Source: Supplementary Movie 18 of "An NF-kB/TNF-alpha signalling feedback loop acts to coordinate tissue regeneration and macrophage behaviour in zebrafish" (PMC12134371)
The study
The authors cut the tailfin of living, anaesthetised zebrafish larvae, film macrophages responding to the injury, and test what NF-kB, TNF-alpha and the TNF receptors do in their migration.

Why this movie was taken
It belongs to a set testing TNF receptor 1b, with or without tnfrsf1b mutagenesis and with or without the NF-kB pathway inhibitor BMS-345541. It is listed as a control larva (no inhibitor) injected with Cas9 protein and gRNAs to tnfrsf1b. Unsure: the list describes magenta cells with the injury at the bottom, but these frames show red cells and the tail seems to lie horizontally, probably with the cut end to the right; the list numbering also looks shifted, so this could be the uninjected control. Red marks macrophages (probably mCherry driven by fms:gal4). One panel; printed clock in hours:minutes, 00:00 to 03:30, 22 frames, about 10 min apart. Scale bar 50 µm.

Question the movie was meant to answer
How do macrophages move, in speed and direction, after a tailfin cut in this condition?

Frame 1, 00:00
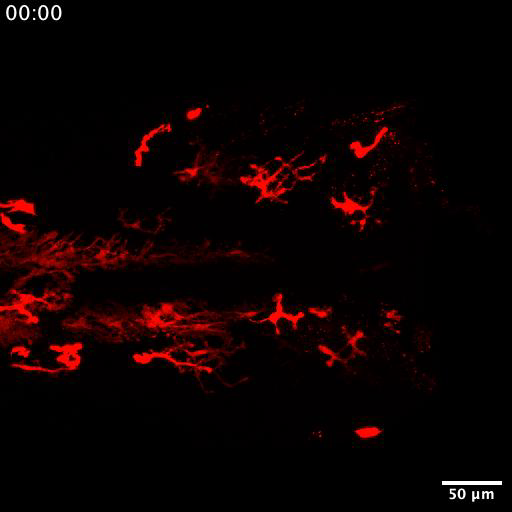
Macrophages patrol the larval tailfin, a thin epidermal fold with sparse mesenchyme around the tip of the notochord and muscle. In other zebrafish wound studies, a cut releases early damage signals and macrophages crawl toward it by extending actin-rich protrusions, clear debris and support regrowth. In one such study, their recruitment needed intracellular calcium release but not reactive oxygen species, which instead activated them (PMC8032883). Some make TNF-alpha, which can activate NF-kB through its receptors. Here Cas9 and guides should disrupt tnfrsf1b, usually mosaically, without the NF-kB inhibitor; the listing is uncertain, so this larva may be an uninjected control. The test is whether macrophages without this receptor still move quickly and in the right direction.

At 00:00 the fms-driven reporter shows macrophages already scattered through the fin fold on both sides of the body axis, some within about 50–100 µm of the presumed cut. Their shapes differ: one near the cut is elongated and bent, as a crawling cell might be, a few are compact, and others spread several branches, probably probing the tissue. Dim, feathery signal flanking the axis may be xanthophores, which also express fms, and the most branched cells could belong to that lineage. One frame cannot show direction, nor whether the cells near the cut were recruited or resident.

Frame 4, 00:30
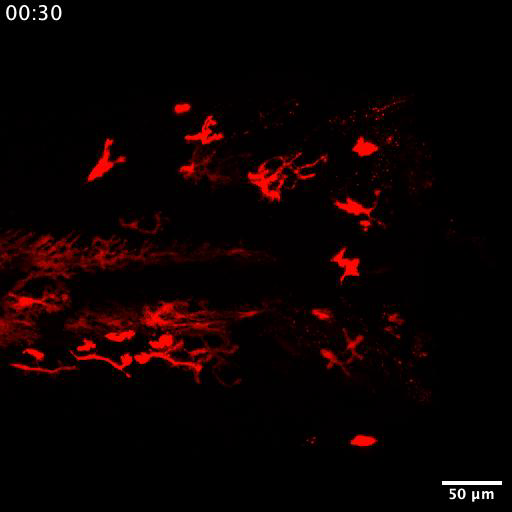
Some macrophages are now migrating toward the presumed cut while others stay put, so motility here is mixed rather than uniform. The branched cell beside the notochord tip pulls in its arms, stretches and crosses the midline, covering roughly 50 µm in the first 10 minutes (about 5 µm/min). It then shortens and advances only another 10–15 µm by 00:30, as if it has paused to sample local cues. Farther toward the trunk, macrophages advance along the ventral fin fold and gather near a branched cell; one dorsal cell appears to jump about 75 µm between 00:20 and 00:30, though 10-minute sampling leaves its identity tentative.

The bent cell near the cut mostly rounds up in place, so its elongated shape did not signal sustained crawling. The feathery network barely changes, strengthening the xanthophore reading. Directed movement persists, but if this larva is a mosaic mutant, the fast cells could still carry working tnfrsf1b.

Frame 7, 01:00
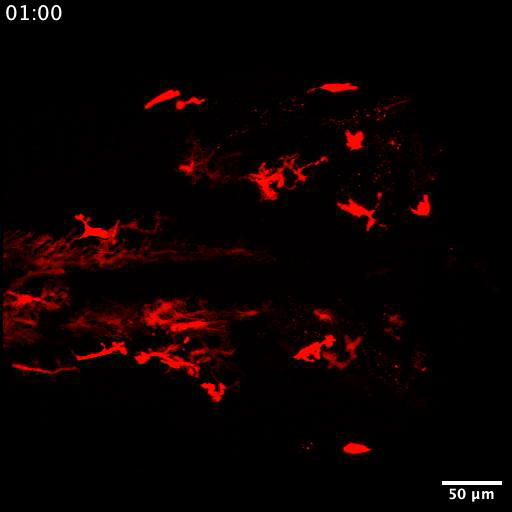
Macrophage recruitment toward the cut is now clear and persistent. One cell leaves the ventral cluster and runs along the fin fold at about 4 µm/min in every interval, ending beside a branched cell that has hardly moved. A dorsal cell covers about 110 µm in 30 minutes along the fin margin, also heading for the cut. Such straight, sustained runs suggest the cells read a tissue-scale gradient, though fin edges and matrix may also guide them.

The midline macrophage confirms that its earlier halt was a pause: it turns dorsally, passes close to a stationary cell, reaches the zone near the cut by 00:50 and then almost stops, as if it had arrived. Another cell climbs to the dorsal margin but then slows beside a compact neighbour, while a new cell emerges near the trunk. Several cells near the cut stay put, changing mainly in outline. If tnfrsf1b is disrupted here, at least some cells still migrate well; mosaicism could explain that.

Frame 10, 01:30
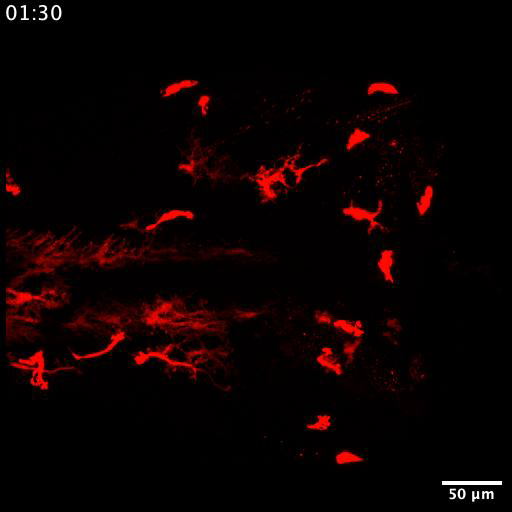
Recruitment is speeding up on the ventral side, where macrophages follow one another toward the presumed cut. The leading ventral cell runs about 60 µm in ten minutes (roughly 6 µm/min), slows, then turns and crosses the midline parallel to the cut edge. That turn suggests it has reached the wound zone and is now searching along it rather than climbing a gradient. Behind it, one elongated shape leaves the branched cluster, and by 01:20 two macrophages advance there at 5–6 µm/min. They were probably two touching cells separating, though a division is possible.

A third cell follows the ventral margin for about 90 µm, slowing as it goes. The dorsal-margin runner advances some 40 µm, then rounds up and stops, while more cells appear from the trunk. Arrivals are staying near the cut, consistent with local stop or retention signals. Migration remains fast and directed, so this larva shows no obvious defect, whether because tnfrsf1b is dispensable, mosaically lost or intact.

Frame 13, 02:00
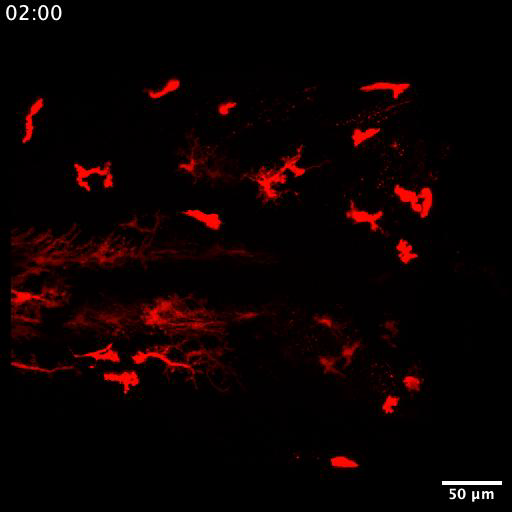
Macrophages are now lining up along the presumed cut, and each slows as it arrives. Two ventral cells advance at 4–5 µm/min, then 2, then almost stop, so probably a local stop or adhesion signal overrides the directional cue. The leader that crossed the midline continues dorsally, about 35 µm in ten minutes, until it presses against a macrophage already at the edge. A second ventral cell then takes much the same route. Two cells following one path makes random searching less likely and suggests a shared cue or matrix track, perhaps signals from that dorsal site.

Supply from the trunk continues: two macrophages enter the dorsal fin, where the branched one speeds up to about 3 µm/min and the elongated one creeps toward the fin margin at only about 1. Ventrally, a stretched macrophage reaches a thin arm to the branched cell at 01:40 and withdraws it by 01:50; another brushes it, then moves on. The cell dorsal to the muscle waits 20 minutes, then jumps nearly 30 µm. The fine-branched cells stay behind, as expected of xanthophores. Migration and arrest both look intact, but tnfrsf1b status remains unknown.

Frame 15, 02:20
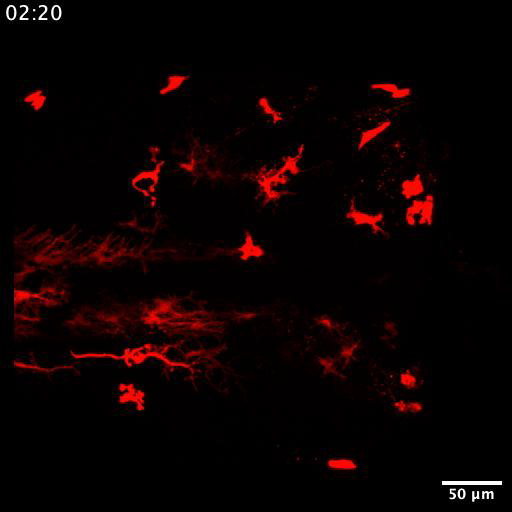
Macrophages are now clustering at one dorsal site along the presumed cut, while trunk cells still move toward it. The compact macrophage near the midline creeps dorsally, about 20 µm by 02:10, then joins the pair there; by 02:20 the three probably occupy two touching clumps. This strengthens the idea of a local attractant, perhaps debris or signals from the macrophages themselves. Other cells near the cut mainly reshape, though one ventral cell moves about 12 µm closer.

Recruits differ in gait. The cell dorsal to the muscle runs about 4 µm/min to the edge of the axis, then stops and spreads protrusions, probably resampling its surroundings. The branched dorsal recruit slows from nearly 3 to just over 2 µm/min, while the cell ahead of it speeds up from 1 to nearly 3.

Two ventral trunk macrophages are briefly linked by a thin strand, which is gone by 02:20. One shifts much of its bulk onto the branched cell while a thin process about 45 µm long keeps its rear end in place, much as it had stretched at 01:40 before drawing back. The process may be an exploring arm or an anchored tail; the other macrophage stays nearby. Both movement and stopping persist, without revealing tnfrsf1b status.

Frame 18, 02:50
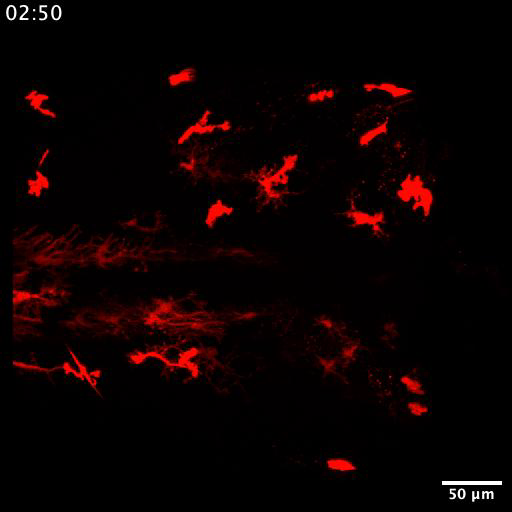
Macrophage traffic has become two-way: some cells still advance toward the presumed cut, while others turn back. The branched dorsal recruit advances about 55 µm, slanting toward the fin margin, and the cell ahead covers about 45 µm, then stops. By contrast, the macrophage paused at the edge of the axis extends trunkward at 02:30, keeps its tail at the old spot, then releases it, ending about 40 µm away dorsally and trunkward. Its pause was probably resampling before repolarisation. A newcomer from the trunk also advances, then slips back roughly 15 µm.

Ventrally, the macrophage stretched onto the branched cell draws back about 40 µm along its long process in ten minutes, to where its rear end had stayed. That makes the process more likely an exploring arm than the tail of a departing cell. Its neighbour apparently takes its place and moves along the branched cell toward the cut.

The dorsal cluster tightens into one mass, consistent with retention. Reversals could mean a weakening gradient or normal patrol; they cannot be attributed to tnfrsf1b loss.

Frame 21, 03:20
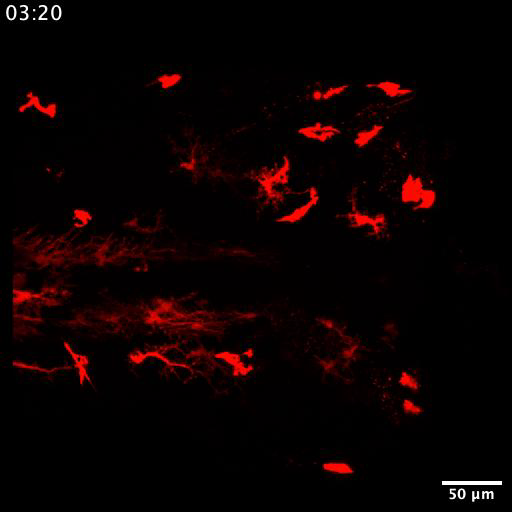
Recruitment toward the presumed cut resumes, so a weakening gradient, which I offered earlier for the reversals, now looks less likely. The macrophage that had turned back near the axis reshapes in place until 03:00, then stretches and covers about 30 µm and then 50 µm in successive intervals, ending against a thin process of the finely branched cell ahead. Its detour looks more like a search followed by repolarisation.

The dorsal recruit ahead changes pace, covering roughly 30, 20 and 50 µm in successive ten-minute intervals, shortening when it slows, and comes close to a cell that is already settled. A trunk macrophage skirts the axis for about 45 µm, while the cell at the dorsal margin slips back 10 µm.

Ventrally, a macrophage leaves the branched cell between 03:10 and 03:20, advancing about 40 µm. The long processes remain behind, confirming two separate cells. Its neighbour only sweeps thin arms.

Arrivals near the cut stay put; the dorsal cluster remains compact with two lobes. Stop-and-go migration persists at up to 5 µm/min, with tnfrsf1b status still unresolved.

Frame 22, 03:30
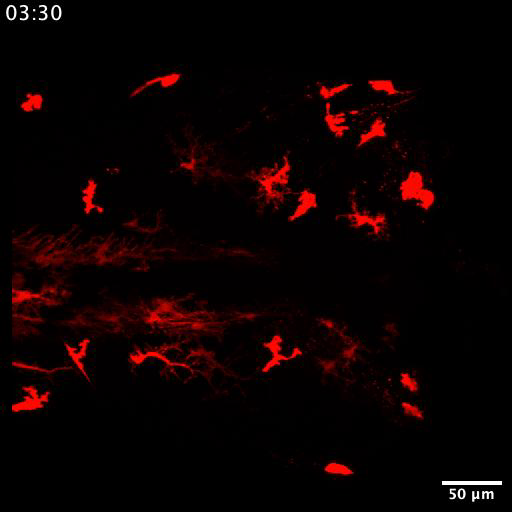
Recruitment is still going on as the movie ends. The ventral macrophage that left the branched cell keeps going toward the presumed cut for another 35 µm or so (about 3.5 µm/min), now with three arms, as if several fronts compete to steer it. Behind it, a new macrophage enters the ventral fin from the trunk. Dorsally, the leading recruit slows to about 15 µm and spreads finger-like protrusions beside a settled cell. The macrophage that met the finely branched cell draws up its rear while its front barely advances, so contact probably halts it.

Not every cell heads for the cut: the trunk macrophage near the axis moves about 18 µm toward the dorsal margin, and the margin cell sends a long process trunkward while its body stays put. The dorsal cluster holds.

Overall, this larva's macrophages combine bursts of roughly 4–6 µm/min, pauses and reversals with net recruitment and retention near the cut. Only comparison with a larva of confirmed genotype could show what tnfrsf1b contributes.

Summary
Macrophages crawl through the thin fin fold by extending protrusions, repolarising and detaching. In other zebrafish wounds, damage signals steer this movement. At 00:00 macrophages were scattered along the tail, with no compact cell yet at the presumed cut edge. By 01:00 one had crossed the midline and settled there, while others ran along both fin margins. By 02:00 about five lay along the edge, each having slowed on arrival. Three gathered at one dorsal site, all of them having crossed the midline from the ventral side, and formed a compact mass by 02:30 that held to 03:30.

Cells kept entering from the trunk, but after 02:00 I saw no clear addition to the edge group; later recruits were still travelling or had stopped short. Some reversed around 02:30–02:50, and one of these then resumed its advance. Finely branched cells, probably xanthophores at least in part, stayed in place. Arrest at the wound probably reflects local retention signals.

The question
The movie answers partly. Macrophages moved in bursts of roughly 4–6 µm/min, separated by pauses, with net movement toward the presumed cut. The frames from 00:30 to 01:30 show the straightest runs, 02:00 shows accumulation at the edge, 02:30–02:50 shows reversals, and 03:20–03:30 shows renewed advance. Ten-minute sampling probably underestimates speed and some identities are tentative. The wound surface is not labelled, though a faint tissue background ends in a nearly straight line close to the edge cells, as a cut fin would.

The role of TNF receptor 1b is not answered. If the larva was injected, these cells migrate well despite possible, probably mosaic, disruption; if uninjected, this is simply the baseline. Confirmed genotypes and tracks from several larvae are needed.

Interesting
1. Three of the edge macrophages gather dorsally and remain in contact for over an hour (02:20–03:30). They may be sharing debris or attracting one another. Other larvae filmed in this set, listed as uninjected without inhibitor and as injected with inhibitor, also form clumps near the cut end, so clustering is not peculiar to this larva. The clustering is clear, its cause is not. Label dying cells, and ablate the first arrival to see whether followers still come.

2. The compact ventral-margin cell shifts about 40 µm outward and trunkward over the movie, most of it by 02:00, and nearby specks shift about 35 µm with it. The branched cell nearer the axis moves only about 10 µm ventrally and the tissue beside the axis 3 µm or less. This graded shift suggests that the ventral fin fold deforms and carries the cell passively, and image alignment alone cannot explain it. I am fairly confident of the deformation, but growth, mounting relaxation or the injury could cause it. Track epidermal nuclei in cut and uncut fins.

3. The dorsal finely branched cell draws in its long cut-facing arms by roughly 20–30 µm, mainly between 01:30 and 02:50, though its body stays in place. Stationary cells may also respond to injury. The ventral branched cell near the cut dims by nearly half, but the feathery network beside the axis fades almost as much, so that dimming is probably bleaching. Confidence in the withdrawal is moderate, because fading also hides thin arms. Compare uncut larvae, using separate macrophage and xanthophore markers.

